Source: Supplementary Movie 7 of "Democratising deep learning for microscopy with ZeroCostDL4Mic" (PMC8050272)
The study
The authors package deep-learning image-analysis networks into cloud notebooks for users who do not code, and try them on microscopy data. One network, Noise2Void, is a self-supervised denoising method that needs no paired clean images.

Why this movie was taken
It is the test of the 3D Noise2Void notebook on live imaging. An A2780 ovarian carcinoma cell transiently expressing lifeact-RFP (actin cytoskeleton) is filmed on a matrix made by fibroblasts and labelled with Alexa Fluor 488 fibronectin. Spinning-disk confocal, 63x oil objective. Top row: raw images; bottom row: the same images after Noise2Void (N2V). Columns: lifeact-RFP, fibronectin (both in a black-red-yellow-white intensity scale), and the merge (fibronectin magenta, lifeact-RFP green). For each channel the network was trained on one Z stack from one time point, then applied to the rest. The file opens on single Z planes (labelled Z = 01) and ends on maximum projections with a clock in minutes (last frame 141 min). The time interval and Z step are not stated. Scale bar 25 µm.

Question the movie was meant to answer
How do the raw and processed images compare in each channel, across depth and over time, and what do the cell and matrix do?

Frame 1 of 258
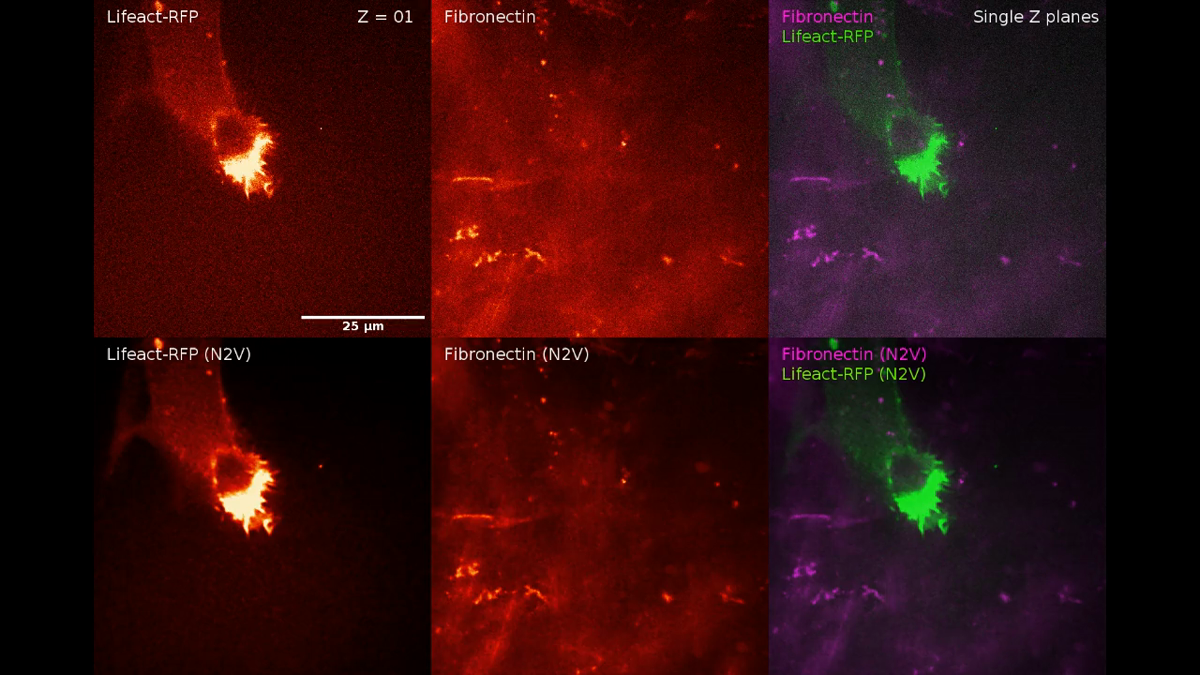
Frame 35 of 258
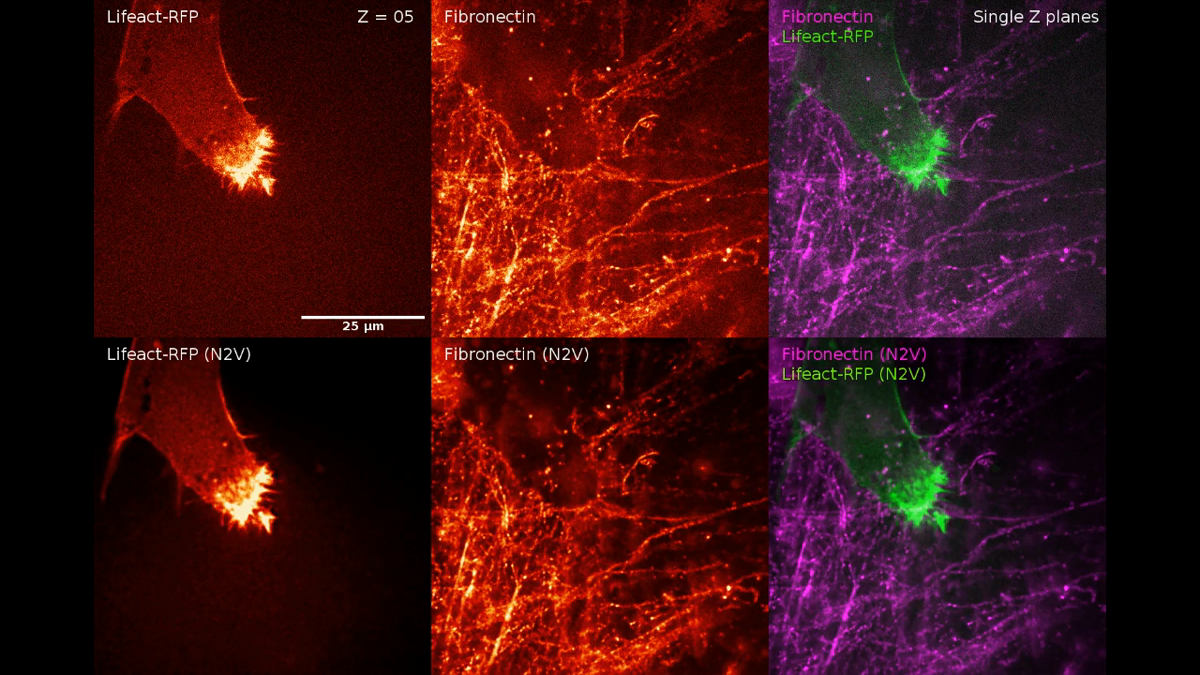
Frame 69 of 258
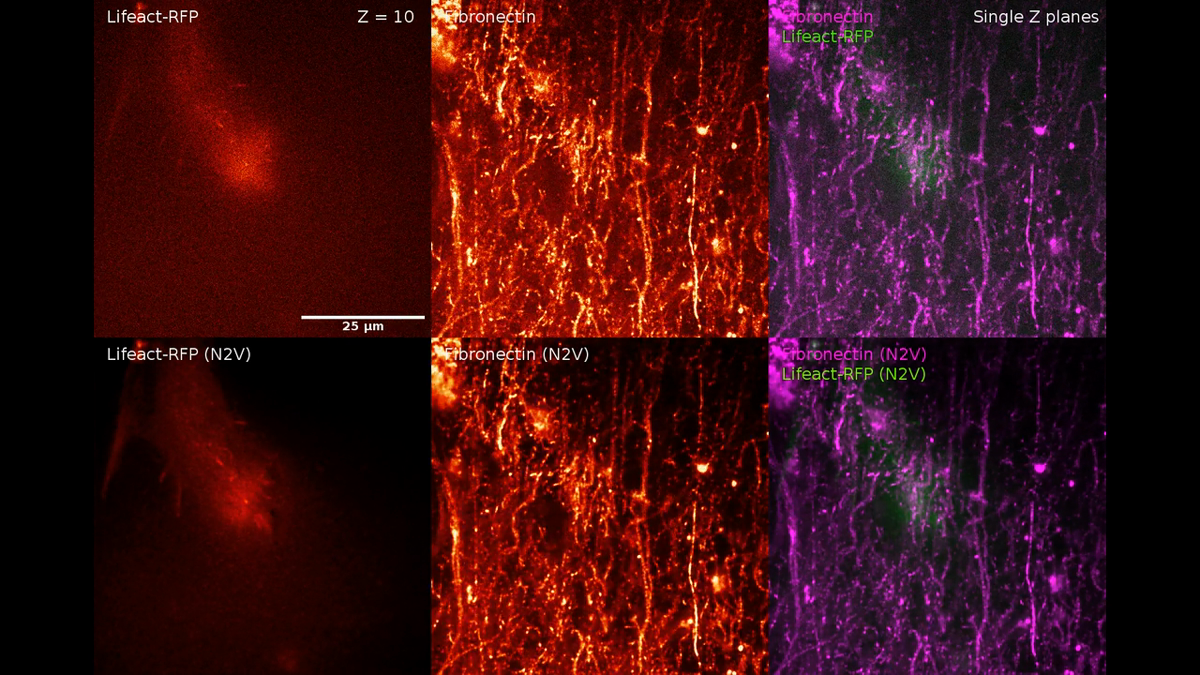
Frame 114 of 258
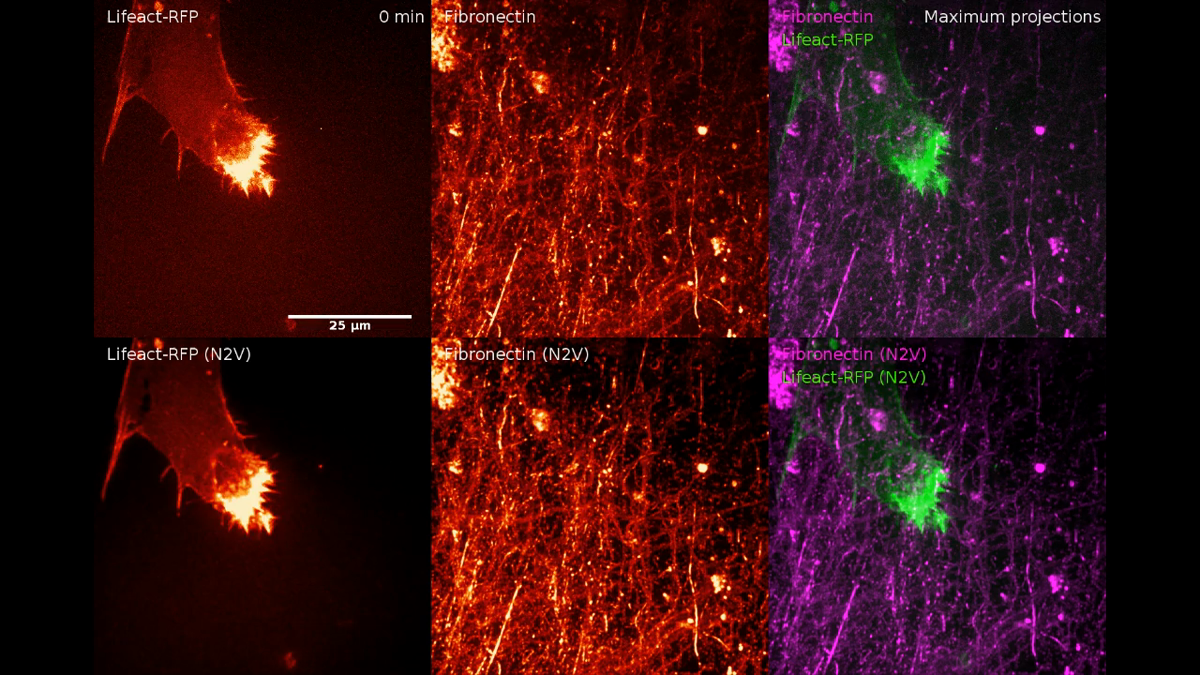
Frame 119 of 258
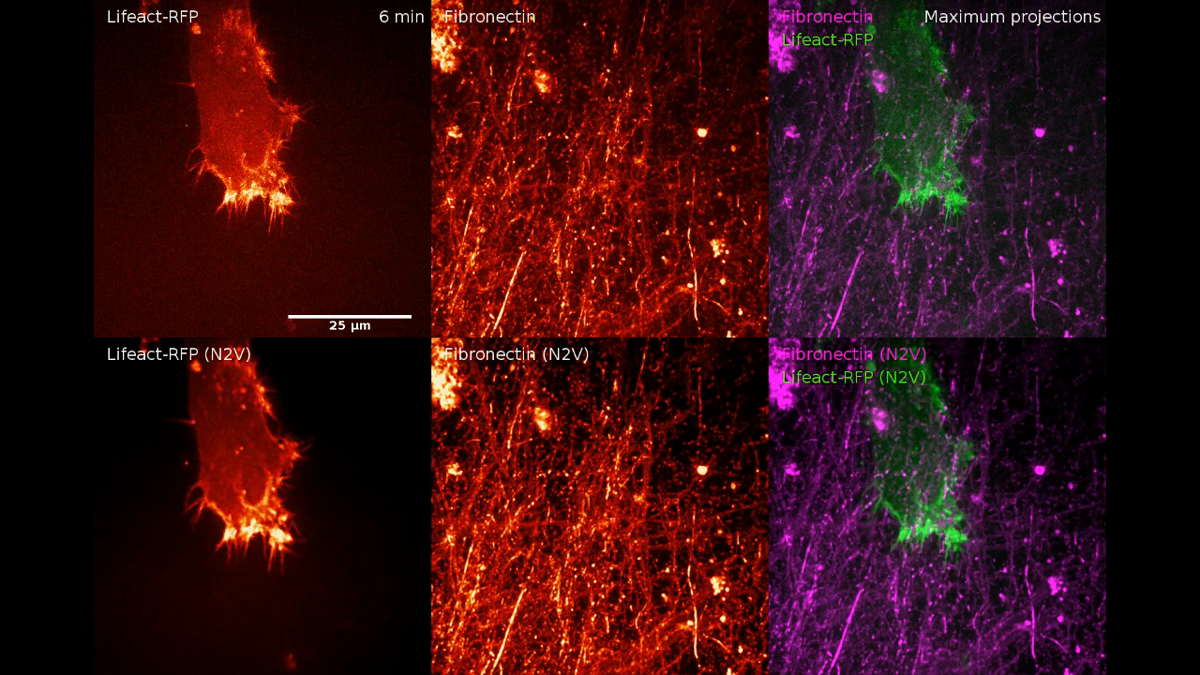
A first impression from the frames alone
A lifeact-poor pocket ringed by outward spikes is rebuilt at the front again and again. Seen: an actin-rimmed pocket appears at 0 min, 18-48 min (about 8 µm wide at 45 min, travelling with the front), about 75 min, and as a ring about 14 µm across at 102 min. It is lost or opened into a crescent between these times. At 0 min it is emptiest in the first planes and closed by about Z = 04. The ring at 30 and 102 min carries spikes around much of its circumference on a knob-like front. Inference: a dorsal cup or circular ruffle that reforms whenever the front becomes a narrow knob; a vacuole, a membrane fold or a raised bulb are alternatives. Recurrence near the moving tip argues against an ordinary nucleus but does not exclude it.

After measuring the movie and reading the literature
Actin ring behind the tip forms and opens
In the one ovarian cancer cell filmed, a roughly 6-10 µm ring of actin with outward spikes sat just behind the moving tip through one long episode (about 24-45 min) and then opened into a crescent, while the inside was usually as bright as the rest of the cell, so neither an empty pocket nor repeated rebuilding is established.

The tests that would settle what this ring is (XZ views of each episode, a membrane label, a fluid marker and a nuclear label) could not be run. What follows concerns one cell.

The first reader saw an actin-rimmed pocket behind a spiky tip that was rebuilt again and again. The ring is real; its emptiness and its repeated rebuilding are not established.

At time zero, the first two planes show a complete rim 9-10 µm across, raw and denoised. It fills in by the fourth plane. Those planes face away from the matrix, whose sharpest planes are deeper. The projection of the same stack hides the ring (43% of sectors), so absence in a projection does not prove loss.

One episode is well followed. With centres allowed to move, the rim covers at least 85% of the circle in 10 of 10 time points at 18-45 min. With fixed centres this is weaker: at least 90% in 7 of 10 denoised, at least 80% in 5 of 10 raw. The ring advances with the tip, then opens at the back from 48 min, when the actin field also jumps. A partial arc at 72-78 min depends on the method (a check against). At 102 min a ring is present just after a field change and a brightness leap in both channels, so no rebuilding was watched. These later rings score no higher than other structures in the movie.

The pocket is not shown to be empty. Its interior is dimmer than the cell body in 3 of 20 projections and brighter in 17. Haze from the rim might mask a darker interior.

I slightly favour a dorsal cup or circular-ruffle-like rim (about 40%): upper planes, a floor within two or three planes, rearward opening. A rounded knob of cytoplasm edged by spikes is almost as likely (37%). A vacuole or nucleus is unlikely but not excluded. Mechanism is untested.

The source paper uses the movie to show denoising; the passages read do not mention a ring, and Fig. 4c shows a late front without a closed one. Recurrent circular dorsal ruffles that stall near edges are known in fibroblasts, and spiky fronts in carcinoma cells in 3D matrix. What may be new is the two together, in one cell, with no replicate: the three other movies opened could not test it. The 48 min merge also mismatches actin and fibronectin, so ring-matrix links should not be read there.

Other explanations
1. Rounded knob of ordinary cytoplasm with cortical and spike actin at its rim (about 37%). For: interior at or above body level in 17 of 20 projections; spikes surround the knob at 102 min. Against: a rim also crosses the rear, cell-body side at 27-45 min.

2. Sealed vacuole or large macropinosome (about 8%). For: round outline. Against: opens at the back from 48 min; interior not darker than cytoplasm in Z01-Z02, though haze limits this test.

3. Nucleus (about 5%). Against: closed by Z04, about 6-7 µm wide at some times, opened within minutes. No nuclear label, so not excluded.

4. Projection, focus or field-change effects alone (about 10%), probably decisive for the 102 min return. Fibronectin fields jump at 51, 66 and 102 min and actin at 48 min. Cell p99 falls from 172 to 119 over 75-99 min and leaps to 221 at 102 min, with fibronectin p95 243 to 373. The opening after 45 min also coincides with the 48 min actin field jump, so a focus change there cannot be excluded.

N2V invention is unlikely: raw images show the rings by eye.

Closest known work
Nearest opened: PMC4289068 (opened, passages). Circular dorsal ruffles on fibroblasts re-form (typically every 5-6 min), stall near cell edges and border actin-depleted areas seen with LifeAct. Same: recurring ring, edge position, relative depletion. Different: fibroblasts, patterned flat substrates, no spiked tip, no matrix. Left as new, if the cup reading is right: such a ring on a spiked tip in cell-derived matrix, in 1 cell.

PMC6158345 (opened, passages): review; invading carcinoma cells in 3D matrix form fronts of many short filopodia, without lamellipodial veils. Same: spiky front. Different: no ring in passages read.

PMC12227070 (opened, passages): A2780 with Lifeact on cell-derived matrix form pseudopodial actin protrusions; no ring in passages read.

PMC11507850 (abstract only): circular dorsal ruffles are closed rings without supporting columnar spikes. This counts against a straightforward circular-ruffle label here.

PMC4854413 (abstract only): RhoA/FHOD3 actin spikes in fibronectin matrix. PMC5481797 (abstract only): circular dorsal ruffles as actin fronts.

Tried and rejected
Whole-frame automatic ring search (a check returned no output; checks ran) mostly picked gaps between filopodia and text-label areas. Other places in the same frames often scored 1.4-1.9 on the same score, about as high as the 72-78 and 102 min rings (1.5-1.7), so that score does not separate those later rings from chance structure. It did find the visible pocket in Z01 and at 33, 36, 42 and 45 min (1.8-2.5).

Local-centre scores choose the best nearby ring and are biased upward; the 0 min projection fit missed the pocket centre. Fixed centres are stricter but can be misplaced.

Fibronectin pairing was not used: its panel is identical at 36 and 39 min (difference 0.0) and jumps at 51 min, while actin jumps at 48 min. Phase-correlation shifts at field jumps had correlation near 0.1 and are not quoted.

